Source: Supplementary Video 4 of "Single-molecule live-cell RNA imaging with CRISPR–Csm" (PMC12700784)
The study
The authors label unmodified endogenous mRNAs in living cells with a catalytically inactive, GFP-tagged, RNA-targeting CRISPR–Csm complex and many guide RNAs tiled along the transcript, then follow individual mRNAs over time.

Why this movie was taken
It is part of the tests of whether blocking translation changes the behaviour of MAP1B mRNA, which encodes a microtubule-associated protein. A live human U2OS cell expresses the Csm complex (GFP on Csm3, nuclear localization signals removed) and 48 guides against the MAP1B 3′ untranslated region. Puromycin, a translation elongation inhibitor, was given at 275 µM for 60 min before imaging. Single grey GFP channel, wide-field, 100× objective: bright spots are the labelled MAP1B mRNA signal; Csm complex without guides gives an even GFP signal. One panel; the box marks the region the authors point to. Recorded at ten frames per second; the printed clock runs from 0.0 to 69.8 s. About half of the file's 700 frames appear to be repeats. Scale bar 10 µm.

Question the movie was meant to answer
How do labelled MAP1B mRNA spots, particularly those in the boxed region, behave over time in a puromycin-treated cell?

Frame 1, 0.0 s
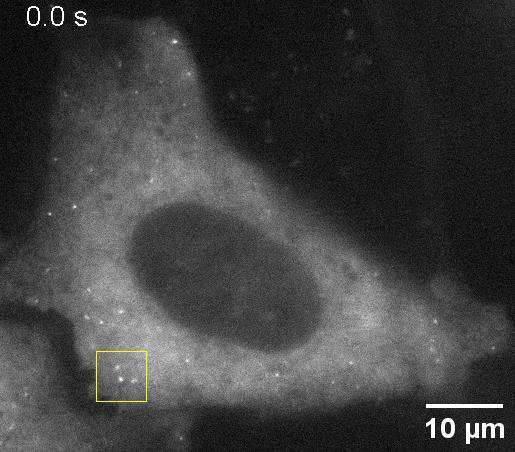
This U2OS cell carries MAP1B mRNA, whose protein product binds microtubules, and the experiment asks how those mRNAs travel once translation is blocked. Up to 48 guides bring GFP-Csm complexes onto one 3′ untranslated region, so a transcript stands out as a point above the unbound complex, which fills the cytoplasm as an even haze. Lacking nuclear localization signals, the complex is largely kept out of the oval nucleus, so this movie reports mainly on cytoplasmic mRNA.

Normally such an mRNA, packaged with proteins, may diffuse, be tethered, or ride motors along the cytoskeleton. Puromycin enters the ribosome, is joined to the growing chain and releases it, so any movement that depends on a nascent peptide should be lost, while movement driven by proteins bound to the RNA itself could persist.

After 60 minutes of drug, the cell is still spread and the labelled mRNAs remain discrete and scattered, some near the nucleus, others in the extensions and at the margin. Three spots lie in the boxed peripheral cytoplasm, one slightly elongated, perhaps two close transcripts or one moving during the exposure. Each spot is probably one or a few mRNAs. A single frame cannot show how they move, nor confirm that translation has stopped.

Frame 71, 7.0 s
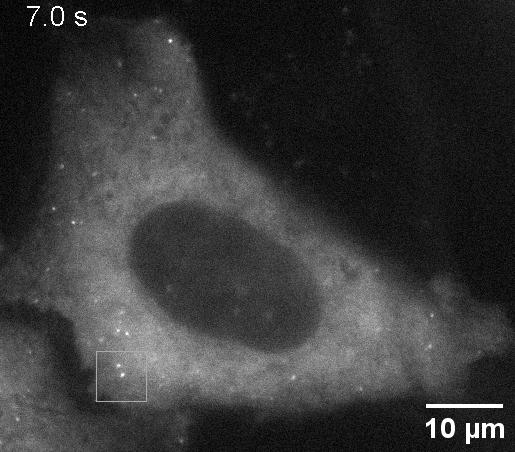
The MAP1B mRNAs show a range of mobility in the drugged cell: some stay almost in place while others move by a micrometre or more. In the boxed periphery, two of the three labelled mRNAs remain neighbours about 1.2 µm apart, shifting by only about 0.2 and 0.6 µm in 7 s while the cell outline holds still. Free diffusion should have separated them further, so they are probably tethered or caged by cytoskeleton or membranes. The third is no longer distinct at its starting place by about 2.4 s. It may have left toward the cell interior, where faint spots appear near the box edge, or drifted out of focus.

Near the side margin, on the same flank of the cell as the box, one mRNA barely moves for 2.4 s, shifts roughly 1.6 µm within the next second, then wanders and partly turns back. A brief motor run or release into diffusion could each explain that step. Either way, an hour of puromycin has not immobilised these mRNAs, though sustained directed transport is not yet evident.

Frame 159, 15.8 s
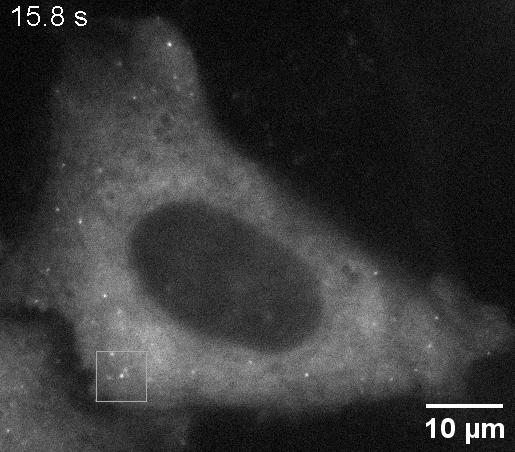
The MAP1B mRNAs seem to split into two groups: some held nearly in place for many seconds, others moving in and out of view within a second or two. In the boxed periphery, both mRNAs of the lingering pair are still held. One stays within about 0.5 µm of its place. Its partner moves by about 1 µm, swinging round from one side of the first to the other, yet remains roughly 1.1 µm from it throughout. The partner is dimmer from about 13.6 s but never leaves, so the dimming probably reflects a small change in focus or GFP signal. The two move independently from second to second, as expected if each is caged or tethered separately nearby and they are not rigidly joined. Fainter spots pass close to the pair from 14.4 s without staying.

Between this region and the nucleus, a bright pair vanishes by 8.4 s and other spots appear nearby, which fits mRNAs diffusing through the focal plane; their identities cannot be matched. Along the side margin, two mRNAs jiggle back and forth yet both end roughly 0.5–0.9 µm inward, perhaps carried by shared cytoplasmic movement. No sustained motor-like run is clear.

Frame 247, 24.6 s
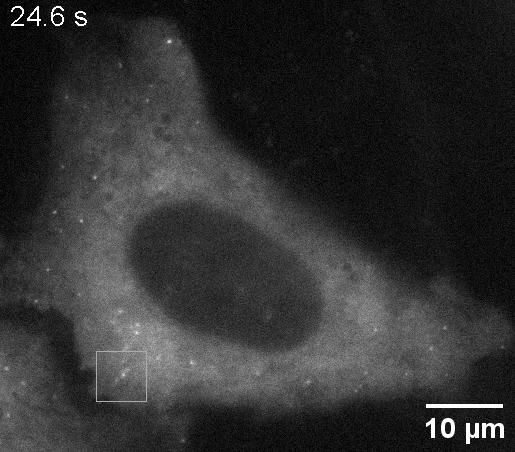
Confinement now looks long-lived for some MAP1B mRNAs. In the boxed periphery, both members of the pair stay for another 9 s: the brighter one within about 0.4 µm of its place, its dimmer partner on the interior side, usually about 1 µm away and swinging between roughly 0.7 and 1.6 µm. Each therefore has some freedom, but within a territory smaller than free diffusion would give. At 24.6 s several fainter signals line up obliquely through the brighter spot, perhaps along a shared cytoskeletal track, which GFP alone cannot show.

Closer to the nucleus, one mRNA barely moves throughout, while a brighter one nearby behaves differently: it keeps its place until about 18.8 s, then shifts by more than a micrometre toward the nucleus within the next second or so and stays in view to about 20.8 s, if it is the same transcript. Other bright spots come and go beside the held one from about 20 s, as expected if untethered mRNAs are diffusing through focus. The side-margin mRNAs no longer shift together, so the shared inward drift I proposed did not continue.

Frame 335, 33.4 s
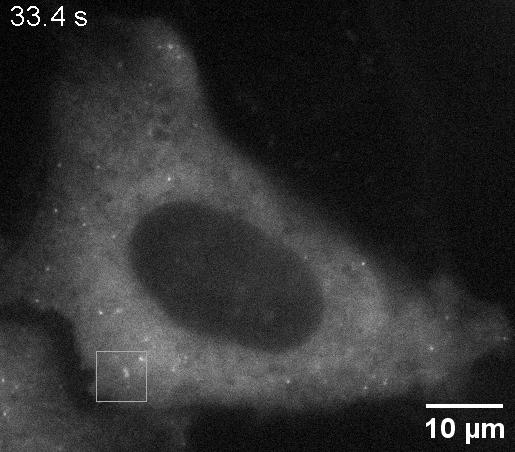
The two boxed MAP1B mRNAs begin to draw together. They keep about 1 µm apart until roughly 28 s, then close to about 0.65 µm by 33.4 s, while the midpoint between them hardly moves. A third, fainter mRNA joins them at intervals between 29.0 and 32.0 s, and by 33.4 s the pair nearly merges into an elongated signal. Their movements show no clear correlation during the approach, so two loosely held transcripts probably came closer in one small patch, and a rigid link was not pulling them. A meshwork cage, a membrane attachment or a loose RNA–protein assembly could hold them. The oblique alignment did not last, so my shared-track idea is weakened.

A bright mRNA appears at the nucleus-facing corner of the box in the last fraction of a second, so it could be an arrival by diffusion or transport. Between the box and nucleus, bright mRNAs change positions from one moment to the next, while one transcript stays within about 0.2 µm, as do two at the side margin. Such close contrast argues against whole-cell drift and for transcript-specific confinement that persists in puromycin.

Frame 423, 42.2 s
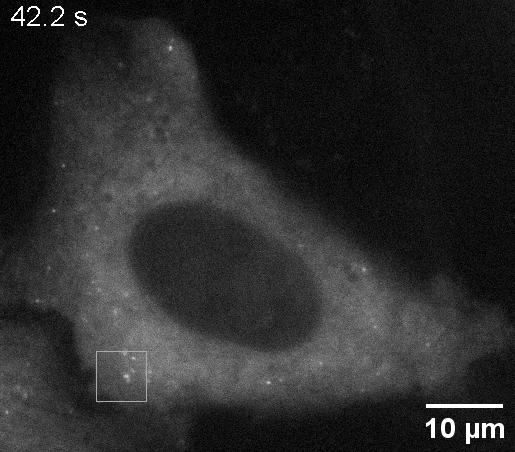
The boxed MAP1B mRNAs go on converging, and now shift as a group. They resolve into two spots about 0.9 µm apart around 34.4–34.6 s, come within about 0.6 µm, open again to 0.9 µm at 37.8 s, and are only about 0.55 µm apart by 42.2 s. Meanwhile the midpoint of the pair moves about 0.7 µm away from the nucleus, so whatever holds them has probably shifted too. Repeated separation argues against a rigid aggregate and fits transcripts jostling on a flexible or shared support. One of the two brightens from about 35 s and dominates at 37.8 s, but the summed signal returns to its earlier level, so a brief visitor or better focus explains this better than lasting recruitment of more mRNA. The mRNA at the nucleus-facing corner is gone from there by 34.8 s. At 42.2 s other labelled mRNAs appear on that side of the box, too late to say whether any will join the pair.

Toward the nucleus, one transcript stays within about 0.3 µm while its neighbour dims and is gone from its place by 37.8 s, through defocus, departure or GFP loss. mRNAs at the side margin and extension tip also hold position within about a micrometre. Confinement therefore occurs in several regions and persists in puromycin; sustained directed transport remains unseen.

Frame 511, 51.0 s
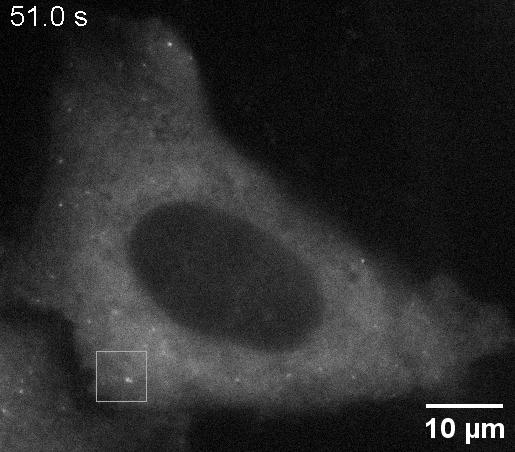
The pair of MAP1B mRNAs in the boxed periphery keeps its shared hold. The nucleus-facing arrivals seen at 42.2 s are no longer beside it by 43.6 s, so they passed by. The pair almost merges around 46.6–48.0 s, then shows two unequal signals again, all within about half a micrometre. Another labelled mRNA is bright just outside the box at 48.0 s but soon lost from that spot, so nearby cytoplasm still lets transcripts move.

At the side margin, one mRNA that had barely moved until 48.0 s lies about 1 µm away by 49.6 s and stays there at 51.0 s, if it is the same transcript. Such a wait-step-wait pattern fits release and recapture or a short motor run, and makes that tether look temporary. The held perinuclear transcript stays within about 0.2 µm, though blurred, probably by defocus. Puromycin therefore leaves both confinement and occasional steps, with no long directed run seen.

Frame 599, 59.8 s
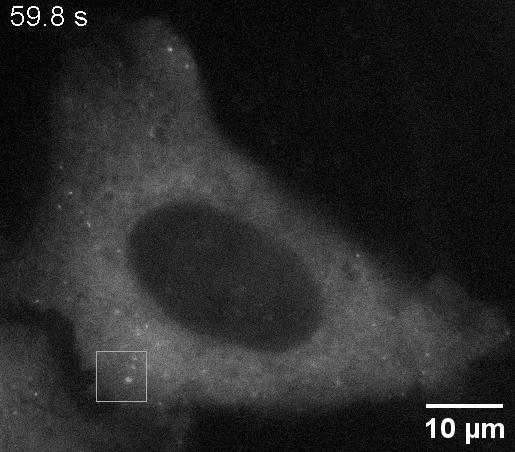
The boxed MAP1B pair stays together for another 9 s while other transcripts roam close by. Its two signals now lie within about half a micrometre, near the limit of what can be separated, and their common position shifts by only about 0.1 µm. Other labelled mRNAs come within 2–3 µm on the nuclear side several times from about 54 s, and two are there at 59.8 s, too late to say whether they will be captured. Beside the nucleus, the held transcript stays within 0.2 µm, whereas its neighbour wanders back and forth over about 2 µm, if it is one mRNA.

Between nucleus and side margin, an mRNA visible from 52.4 s shifts about 2 µm outward by 58.4 s, then seems to lie slightly back inward. At this speed, slow diffusion explains that path as well as a motor would.

The extension-tip mRNA ends about 0.7 µm closer to the cell body, but it has already covered that range in both directions, so this fits jostling around a flexible anchor better than a steady flow of the cortex. One on the opposite margin slides about 0.9 µm along the cell edge by 54.0 s, not into the cell. Confinement therefore need not mean a fixed position.

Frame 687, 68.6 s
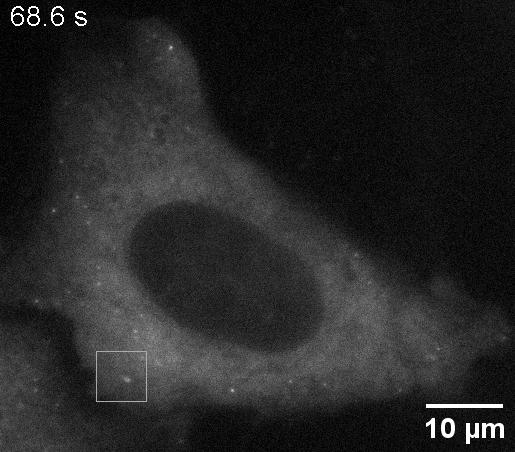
The boxed MAP1B mRNAs remain confined to the end, blending and partly separating within about 0.3 µm. The two transcripts on their nuclear side have gone from there by 61.2 s without joining, and later visitors leave too, so coming close is evidently not enough for capture. The held transcript beside the nucleus also keeps its place, but faintly.

At the side margin, the mRNA that stepped away around 49 s moves back about 1 µm by 64 s, to nearly where it was before the step, and then largely holds. A return to the same place fits a flexible tether or two nearby holding sites better than release to diffuse freely. Its neighbour moves inward meanwhile, so shared flow is unlikely. The extension-tip mRNA stays near its place.

The best candidate for a motor run is at the cell edge flanking the nucleus, where an mRNA covers about 4 µm from 65.6 to 68.6 s, if it is one transcript. It had drifted the opposite way beforehand, so fast diffusion is as plausible. Overall, confinement outlasts an hour of puromycin, probably through RNA-bound proteins or physical caging instead of nascent peptide.

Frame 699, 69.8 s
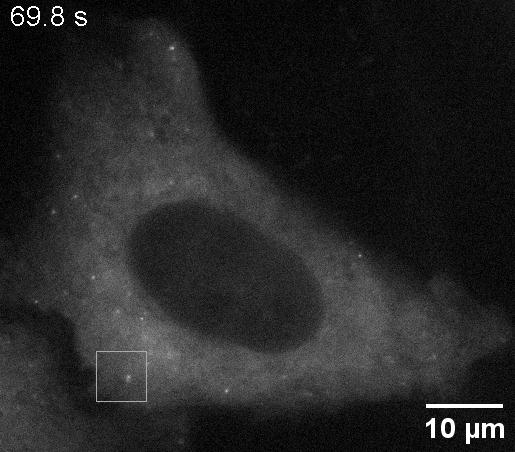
The boxed MAP1B mRNAs stay confined to the last frame. Their elongated signal tightens into one compact spot by 69.2 s and shifts only about 0.3 µm, as expected for two transcripts jostling in one cage. Others hold still at the side margin and extension tip. The held transcript beside the nucleus becomes sharp again at 69.8 s, so its earlier faintness was probably defocus and not loss of GFP.

Its bright neighbour stays until 69.0 s, then leaves within 0.2 s; spots appear 3–6 µm away, but none can be matched to it. Such abrupt disappearance fits untethered diffusion.

The candidate motor run at the edge below the nucleus did not continue: that mRNA moves about 0.7 µm by 69.2 s and then hovers, which favours diffusion or at most a brief run. Confinement and free movement therefore coexist after puromycin; without an untreated cell, this movie cannot show whether the drug changed their balance.

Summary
U2OS cytoplasm restrains some MAP1B mRNAs while letting others roam. GFP-Csm complexes on the 3′ untranslated region mark each transcript or small group above unbound complex, and exclusion of the complex from the nucleus limits the view to cytoplasm. After an hour of puromycin, labelled mRNAs are discrete and scattered (0.0 s). Within seconds they differ: some stay within fractions of a micrometre, while others shift by micrometres or appear and vanish, probably by diffusing through focus.

In the boxed periphery, two neighbouring mRNAs slowly come together. They stay about 1.2 µm apart and jitter independently for the first 20 s, are near 0.7 µm at 30–40 s, and from about 45 s share one elongated signal, at most about 0.5 µm apart, to the end. Transcripts nearby around 42.2 and 59.8 s leave without joining. Elsewhere, one side-margin mRNA steps about 1 µm at 49 s and returns by 64 s. Another covers about 4 µm along the edge flanking the nucleus at 65.6–68.6 s but soon hovers. The haze dims by about 40%, probably through bleaching, so late losses need not mean departure or RNA decay.

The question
Boxed MAP1B mRNAs show confined movement and convergence: two persist for 70 s while their midpoint shifts only about 1.4 µm, mostly at 33–42 s. Their near-merger does not leave them brighter than the two were at first, so lasting recruitment of more mRNA is not supported. Outside the box, mRNAs range from nearly fixed to mobile, but none makes an unmistakable, sustained motor run.

The movie answers how these mRNAs behave, but only partly addresses translation's role. If puromycin worked, confinement does not require an intact nascent chain. β-actin mRNA in fibroblasts moves faster and is less corralled after puromycin (PMC4764586), so lasting confinement here is notable. The authors' untreated MAP1B cell (Supplementary Video 2) also has both held and mobile spots, with similar short-term displacements among those that can be followed. That is one cell each, and the untreated one is partly saturated early, so a drug effect can be neither shown nor excluded, and translation itself is not read out.

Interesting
First, two boxed mRNAs move independently, then converge and stay together while passers-by leave. They could meet by chance in one cage, or be captured by a membrane site or loose RNA–protein assembly. I am confident of the convergence and unsure of its cause; once they overlap, binding cannot be told from closeness. Clusters of anchored mRNAs are known for transcripts carried by the kinesin KIF1C (PMC8594469); whether MAP1B mRNA uses that route is not shown here. Two-colour labelling, with endoplasmic reticulum, microtubule and granule markers, would help.

Second, mRNAs are held near the extension tip and at the margin facing a neighbouring cell, at nearly the same places from 0.0 to 69.8 s. Peripheral anchoring is known for some other mRNAs. I am fairly sure of persistence, but not that the spots are MAP1B mRNA; the stillest could be fixed debris. Fixed-cell RNA FISH, adhesion markers and cytoskeletal drugs could test this.

Third, the side-margin mRNA's step and return suggest a flexible tether or two holding sites more than a motor run. My confidence is moderate, since the spot is followed throughout but only one such case is clear. Faster imaging with microtubule labelling, before and after nocodazole or motor inhibition, would help.

